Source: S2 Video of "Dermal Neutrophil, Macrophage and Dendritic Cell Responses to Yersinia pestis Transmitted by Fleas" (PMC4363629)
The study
The authors let rat fleas (Xenopsylla cheopis) feed on the ears of anaesthetised mice and film immune cells in the living skin by confocal microscopy, comparing bites of uninfected fleas and of fleas blocked by Y. pestis, with or without bacteria left in the skin.

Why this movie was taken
It is an example of the blocked-flea condition in which no bacteria were detected at the bite. Two fleas blocked with mCherry-expressing Y. pestis fed for 50 min on a LysM-eGFP mouse. Bright green cells are neutrophils, dim green cells are macrophages. Blue (Sytox Blue, first frame only) marks nuclei of cells damaged by feeding, so it shows the bite sites. Red would show bacteria; the red seen is autofluorescence of hairs and hair follicles. White arrowheads mark three example dim cells. Single panel, 20x objective, Z stacks every 2 min for about 4 h, starting ~15 min after feeding; the printed clock ends at 4 h 22 min. No scale bar in the frames shown.

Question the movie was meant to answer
Do neutrophils and macrophages respond to blocked-flea bites without detected bacteria, and if so, how much and where?

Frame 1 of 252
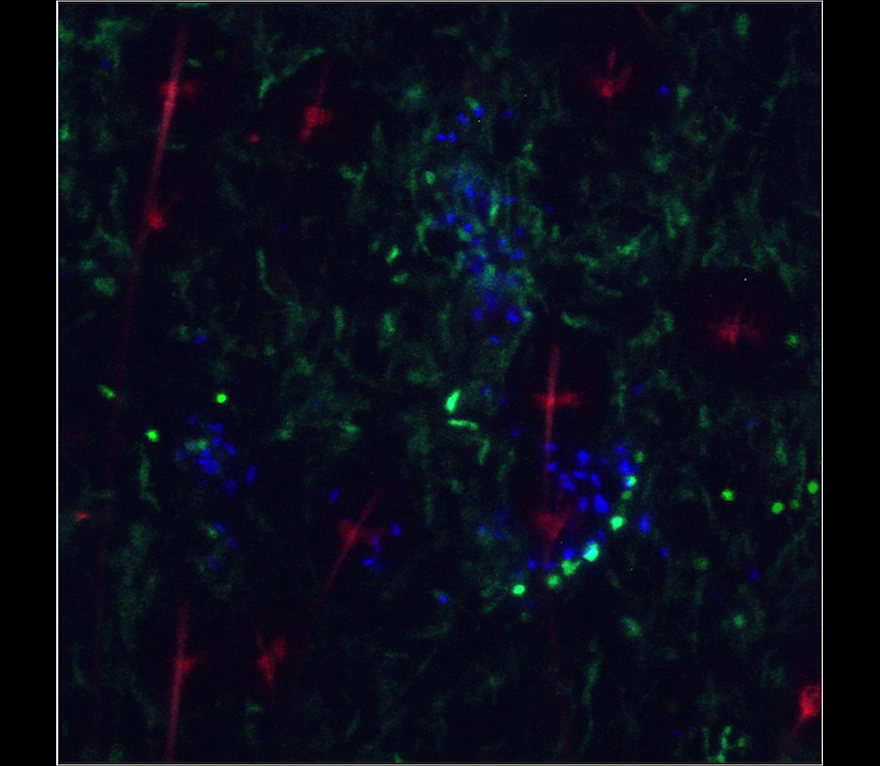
The system is the dermis of a living mouse ear, just wounded by flea mouthparts. Resident macrophages, which express LysM-eGFP weakly, form the dim network of elongated and branched cells between the hair follicles. Neutrophils express it strongly and normally patrol in blood, with few in resting skin. When probing tears cells and small vessels, the damaged tissue is known to release signals such as ATP and formyl peptides, and activated endothelium then lets neutrophils out to crawl toward the injury. Yersinia would add microbial cues, but none was detected here, so the experiment asks how far the bite itself, including flea saliva, mobilises each cell type.

About 15 min after feeding, the tissue is injured but recruitment is slight. Sytox Blue, which enters only cells with broken membranes, labels several separate clusters of nuclei, so the fleas probably probed more than once. Neutrophils are few. Most form a curved row along the edge of the damage beside one follicle, perhaps held in or just outside a vessel, though a still frame cannot tell. The other two large clusters have few or none, so damage alone does not predict where neutrophils are at this moment. Macrophages are spread widely, without an obvious gathering at most bites. The mCherry channel shows only hairs and follicles.

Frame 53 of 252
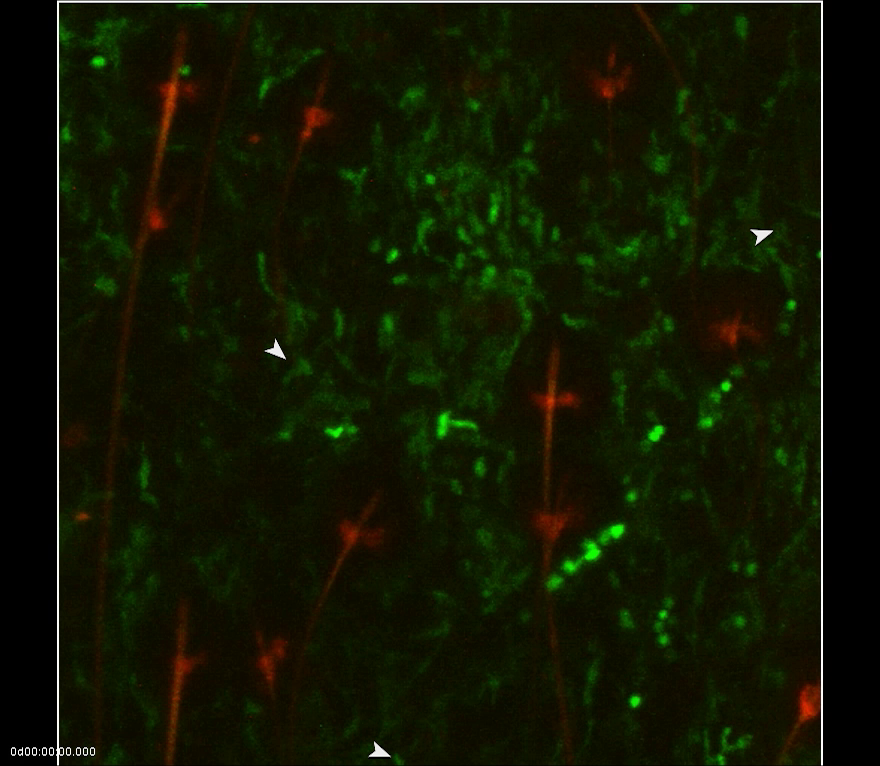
Neutrophils are already redistributing while macrophages hold their places. The opening view was a still, so the clock only starts here, and the gap between the two scans is not given. In that gap the round neutrophils near the smaller bite and at the far side of the field left, and others appeared, several in short files. About four of the row beside the follicle sit almost where they were, while its end cells are gone or dimmer. Staying put is too slow for free flow, so these cells are probably adhering to vessel wall or stalled; files of rounded cells fit vessels, which are not labelled. No bite shows a clear swarm yet.

Macrophages, including branched and elongated ones, keep their shapes and sites, as expected of resident cells over a short gap. They are dense at the largest damaged site but almost absent from the damaged areas of the smaller bite and the follicle bite. Their brighter look probably reflects display settings, not more LysM expression, and the missing Sytox Blue signal does not mean repair, since it is shown only in the first scan.

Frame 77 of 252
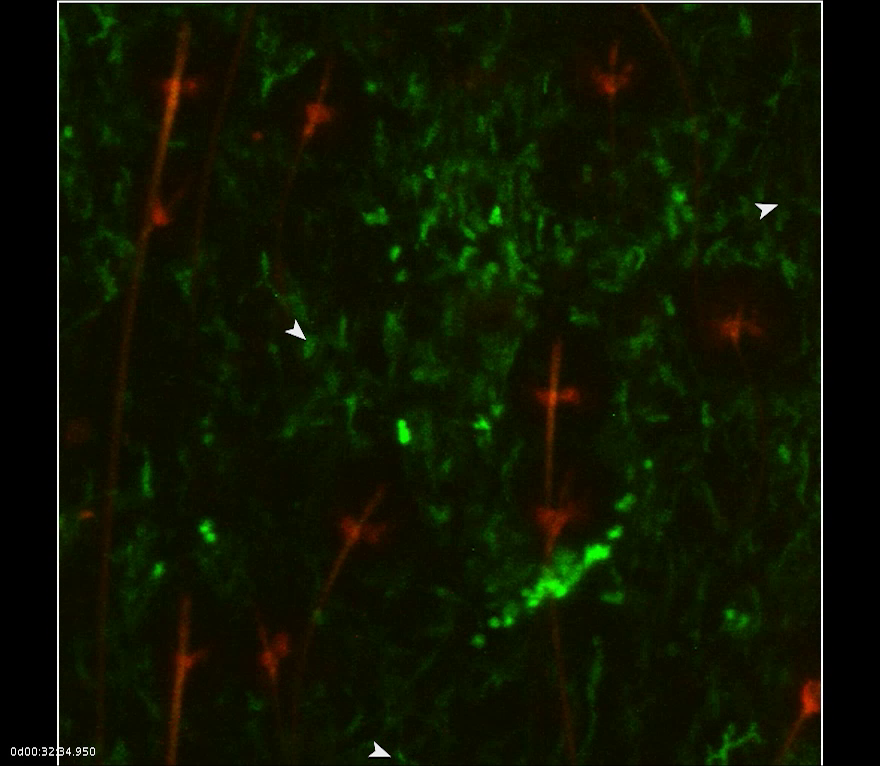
Neutrophil recruitment is now concentrating at one bite. Over 32 min the row beside the follicle becomes a longer, denser band whose bright area roughly doubles. For about 15 min it stays mostly a thin file, with extra cells near its ends. It then fills in, and by 25 min bright cells also lie off the line on the follicle side, forming a broad mass. This is what arrest in a vessel followed by exit into injured dermis would look like, although crowding inside a wider vessel remains possible. Neutrophils elsewhere are transient: a loose group across from the band appears at 5 min and is largely gone by 10, probably carried by or rolling in blood. Local retention thus distinguishes this site, perhaps through activated endothelium and damage signals.

Most macrophages still hold position, but two of the three arrowheads shift by about two neutrophil diameters, further than the follicles do. If they track the same cells, some dim cells creep slowly, so far without gathering at the band.

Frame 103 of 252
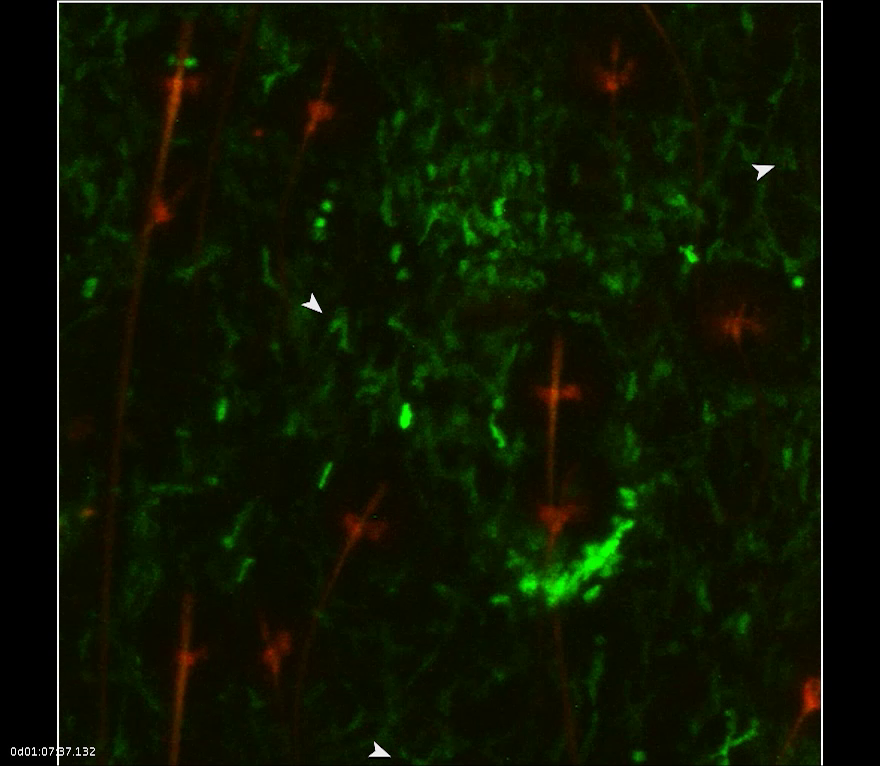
Neutrophils at the follicle bite keep accumulating while they reshuffle. From 32 to 67 min the bright area of the band grows by about a half, more slowly than before, and its cells keep rearranging: the band loosens, extends at its outer end by 47-52 min, draws into two clumps at 60, then spreads out again, with ragged, elongated cells on both sides. Stalled blood cells would not do this, so it strengthens the case for neutrophils crawling in the dermis, though some may still be in a vessel. Arrival probably still exceeds departure. Neutrophils can amplify their own recruitment through LTB4 in damaged tissue [PMC7372224], but no compact swarm forms here, so any such relay is probably weak.

Elsewhere neutrophils mostly pass through: a short file at 42 min is gone by 45, and scattered round cells come and go. Straight, rod-like ones appearing at 60-67 min may be squeezed in capillaries. One bright cell or pair near the centre stays, changing shape.

Two arrowheads advance slowly again while the third stays put. None approaches the band, but the cell between the smaller and largest bites is edging toward the largest one.

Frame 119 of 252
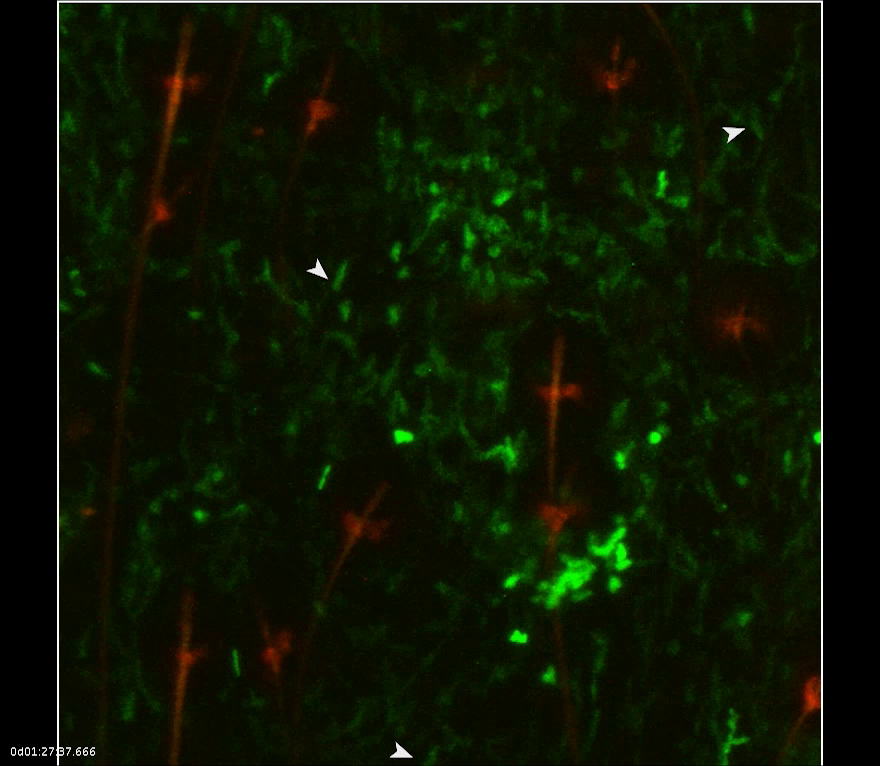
Neutrophils at the follicle bite have stopped accumulating in one compact mass, which was largest at about 70 min, and are now trading cells with the surrounding dermis. The band thins into a narrow file around 77-80 min, then breaks into clumps by 87. Individual cells can be seen leaving: one works its way steadily outward from about 72 min, and a small group separates from the inner end at 80 and moves away from the band. Other neutrophils collect beyond the outer end, though whether they are arriving or leaving is unclear. Slow, outward, off-line movement fits crawling in tissue, and probably means the attractant is weak or fading.

The bright object near the centre repeatedly splits and rejoins, so it is probably two neutrophils in contact. One rod-like cell does not move for 20 min, consistent with capillary plugging.

Macrophages now respond at the smaller bite. Its damaged area held almost no dim cells, but an elongated one crawls in from the side at 70-75 min and shortens beside the dead nuclei, and other dim cells sit nearby by 87. All three marked dim cells creep too, one still toward the largest bite, none toward the band.

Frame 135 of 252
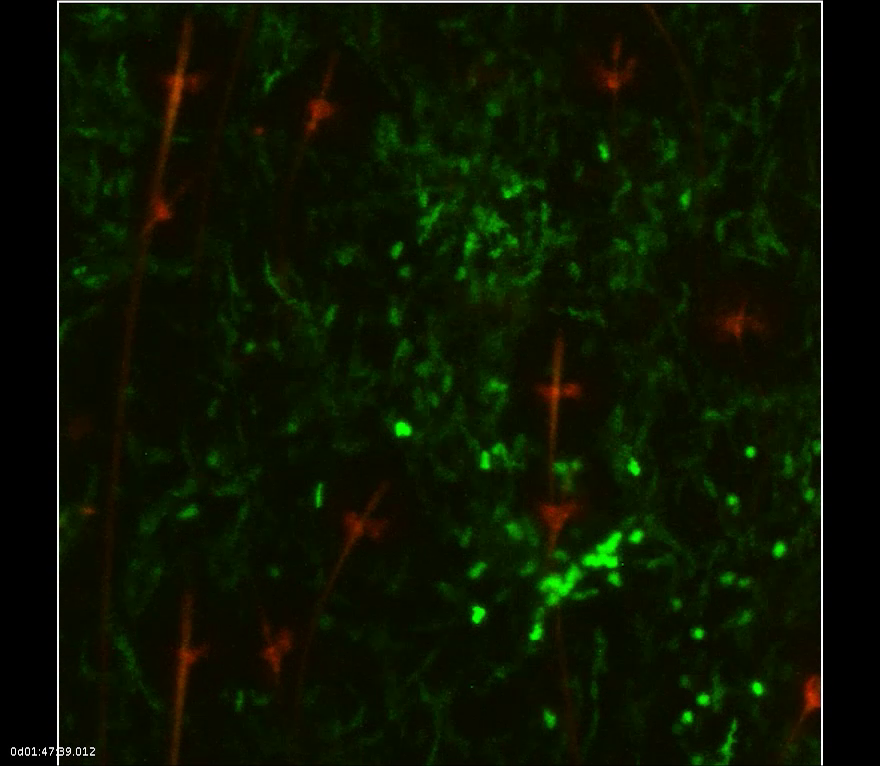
Neutrophils at the follicle bite are loosely held, without swarming: the focus persists but thins slightly. From 87 to 92 min they form a ragged mass. By 97 they line up in a nearly straight file, probably along or inside a vessel, though a collagen bundle would also fit. By 107 the file has split into two clumps with a short tail at the inner end. The small group that had moved off turns back by 92-97 and comes close to the inner end, so its exit was an excursion. Two cells then lie there: one shifts sideways until about 102 and slows, the other slides along the band's end. Departure and return nearly cancel, perhaps with a small net loss.

On the far side, several round, well-spaced neutrophils appear at 107 that were not there at 102. That abruptness suggests delivery by blood, not migration out of the band; whether they stay is the test. The rod-like cell has slid less than its own length, so slow crawling inside a capillary is possible as well as plugging.

Macrophages have gathered in small numbers at the smaller bite, several dim cells now lying at its lower edge, and a few dim cells begin to enter the damaged area between follicle and band. The marked cells keep their pace, roughly one neutrophil diameter per 10 min, until their arrowheads fade.

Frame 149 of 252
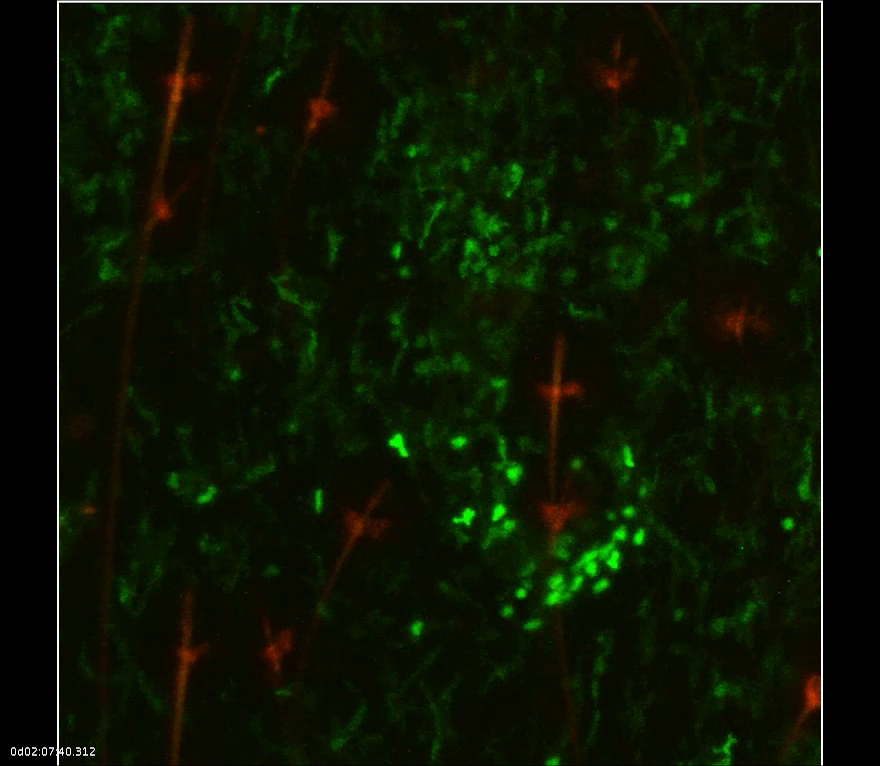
The neutrophil focus at the follicle is loosening into separate cells, and some of its members are taking up positions on the other side of the follicle. From 107 to 117 min the inner clump stays tight. By 127 the band is a looser array of distinguishable cells, with a few rounded ones loose beyond its inner end, so contacts between cells are probably transient.

The neutrophil that had shifted sideways from that end does not keep going outward: it curves along the follicle's flank. A second peels off at about 115, stretches, and follows a similar path. A shared track or a weak cue near the follicle could explain this, but two cells are thin evidence.

Most of the round neutrophils on the far side vanish by 112, and another scatter at 120-122 is gone by 125, which supports passage in blood. The rod-like cell barely moves, again favouring a plug. Dim macrophages remain at the smaller bite, joined now and then by a single neutrophil, and more dim cells lie in the damaged area between follicle and band, though out-of-focus neutrophils may add to that. None joins the band itself.

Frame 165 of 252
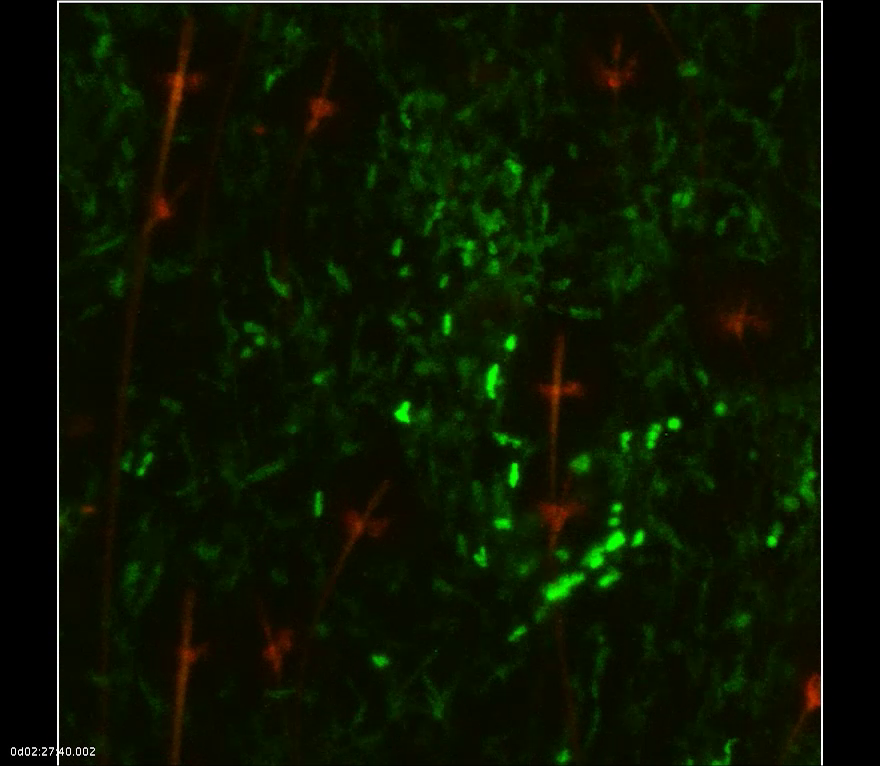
Neutrophils across the follicle from the band are now migrating as a loose stream, which makes the shared-track idea more convincing. At 127 min several sit in a cluster on the follicle's flank. By 137-140 they form a curved file, and its leading members keep advancing away from the band, at first two to three cell diameters every 2.5 min and about two by 147. That pace fits crawling. They may be following a vessel wall, nerve or collagen bundle, or a weak cue further along; the largest bite lies ahead of them. Guidance is incomplete, since one cell in the file stalls from about 137 min.

Meanwhile the band packs into a bright clump at its outer end by 137, then becomes a narrow file with gaps by 147. Its losses may feed the stream, though I cannot trace every cell across.

Round neutrophils on the far side again come and go within minutes, as expected in blood, while the rod-like cell is still fixed. Dim macrophages do not join the stream. They thin out at the smaller bite but still lie in the damaged area beside the follicle.

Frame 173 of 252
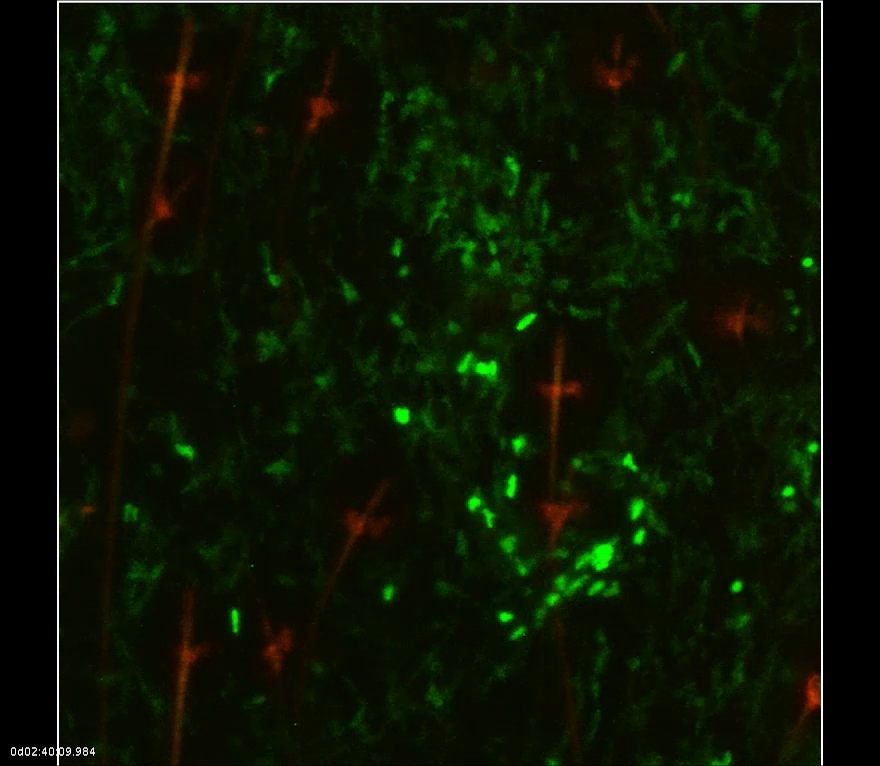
Neutrophils now form a broken arc around the follicle, because the stream's front has stalled while cells behind it keep coming. The large neutrophil near its head barely advances until about 157 min. By 160 it seems to have paired with a neighbour that had been further ahead and apparently turned back, while only one cell nearby edges onward. Two or more followers climb the flank, and others fill the gap toward the band, which strengthens the case that the band feeds the stream. Reversal and pausing argue against a strong, steady attractant ahead; a shared track or short-range contact cues would fit better.

The band keeps a bright clump at its middle, with smaller cells strung out on the follicle side. It is now clearly smaller than at its largest, so loss, partly into the stream, outweighs arrival.

The rod-like neutrophil held its place until about 155 min, then was gone by 157. Such abrupt release suits a capillary plug carried off by blood. A similar rod appears elsewhere at 160, but its identity is unknown. Dim macrophages stay away from the band and stream but still occupy part of the damaged area beside the follicle, which was empty at the start.

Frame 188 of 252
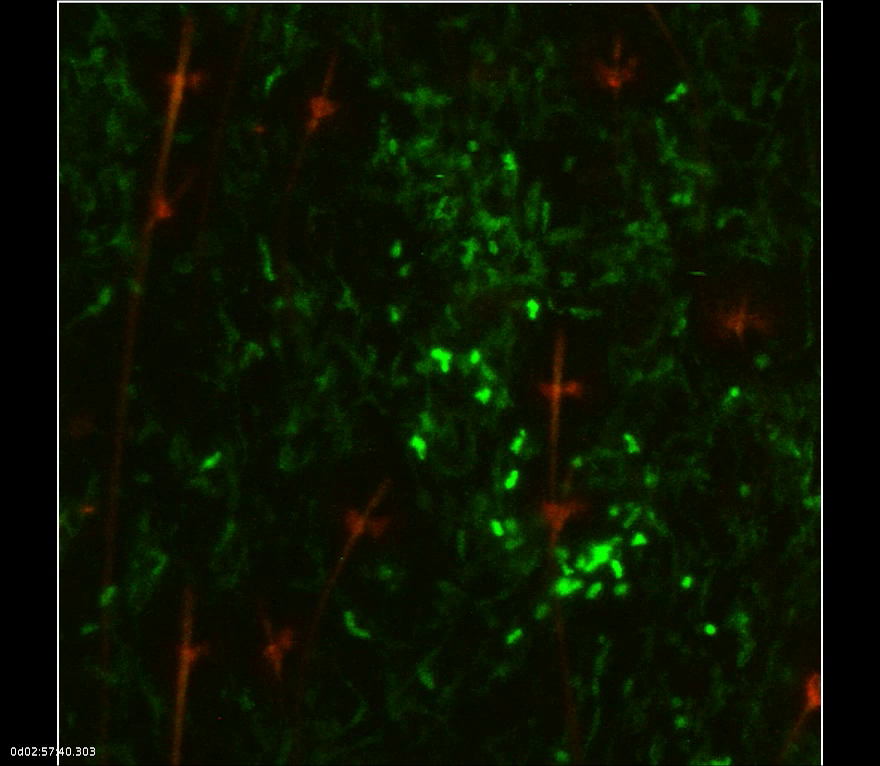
Neutrophils in the stream now behave as individuals, and fewer follow from the band. Two cells beside the follicle barely move, while another accelerates after about 165 min, passes them about two cell widths to the side, and ends close to the bright pair further along. The pair has itself separated by 177, so contact between these cells is brief. A bright cell beyond the stream first edges onward, then turns back. Overtaking on a parallel path weakens my idea of one narrow shared track; short-range cues or intrinsic stop-and-go crawling fit better.

Behind them a gap opens toward the band, so it probably feeds the stream less. Traffic also runs inward: one neutrophil off the band's outer end appears to merge with it by about 170. The band stretches into a file at 170-172, then gathers into a clump ringed by separate cells, so the focus turns over without clear growth.

Round neutrophils on the far side again surge around 170 and mostly vanish by 175, as expected in blood. Dim macrophages are few at the smaller bite now and do not gather at the band.

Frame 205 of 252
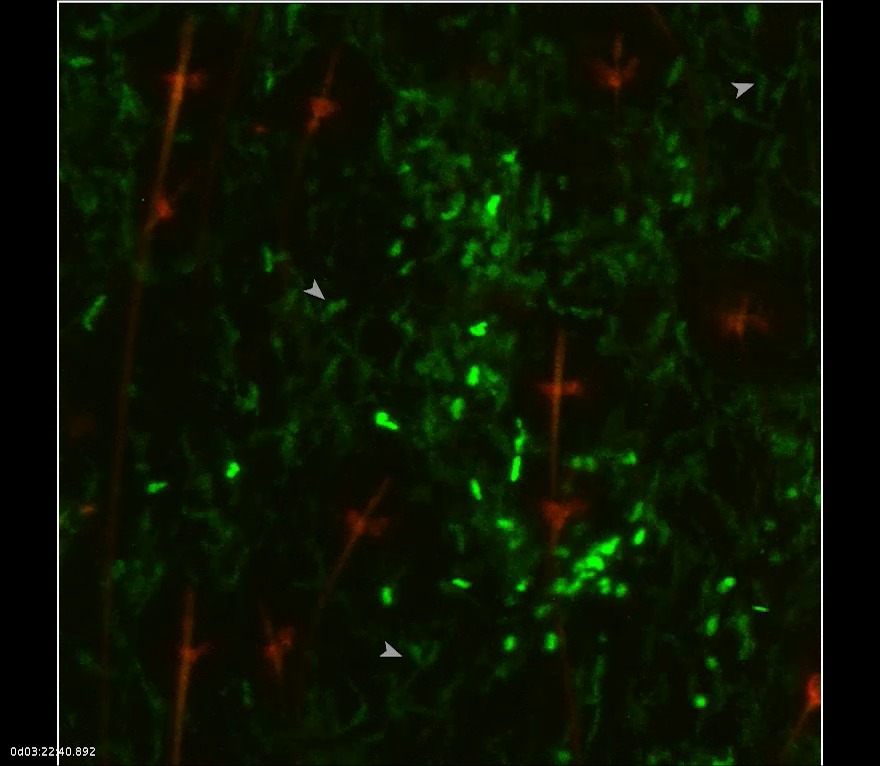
Neutrophils beyond the follicle now move in opposing directions, so no single gradient appears to guide them. The cell that had turned back keeps retreating and meets neutrophils of the former stream at about 193 min. Another advances past it the other way and, if I follow the same cell, enters the largest damaged site at about 193 and is well inside its dense macrophages by 203. A third drifts sideways. One more neutrophil crawls up to the smaller bite from about 175 and settles beside it. The dead cells at these bites may thus still attract or retain neutrophils hours later, although individual stop-and-go crawling would also bring some there.

The two neutrophils beside the follicle hardly move for 25 min but end up stretched end to end. They are probably adherent or confined, perhaps in a capillary, although one or two cells creep along the flank next to them.

The band tightens from a cluster into a file by 185 and ends somewhat smaller, so loss slightly exceeds arrival. Far-side rounded neutrophils surge at 185 and 193 and are nearly gone by 200, as expected of blood traffic. Macrophages, three again marked by arrowheads, do not converge on the band.

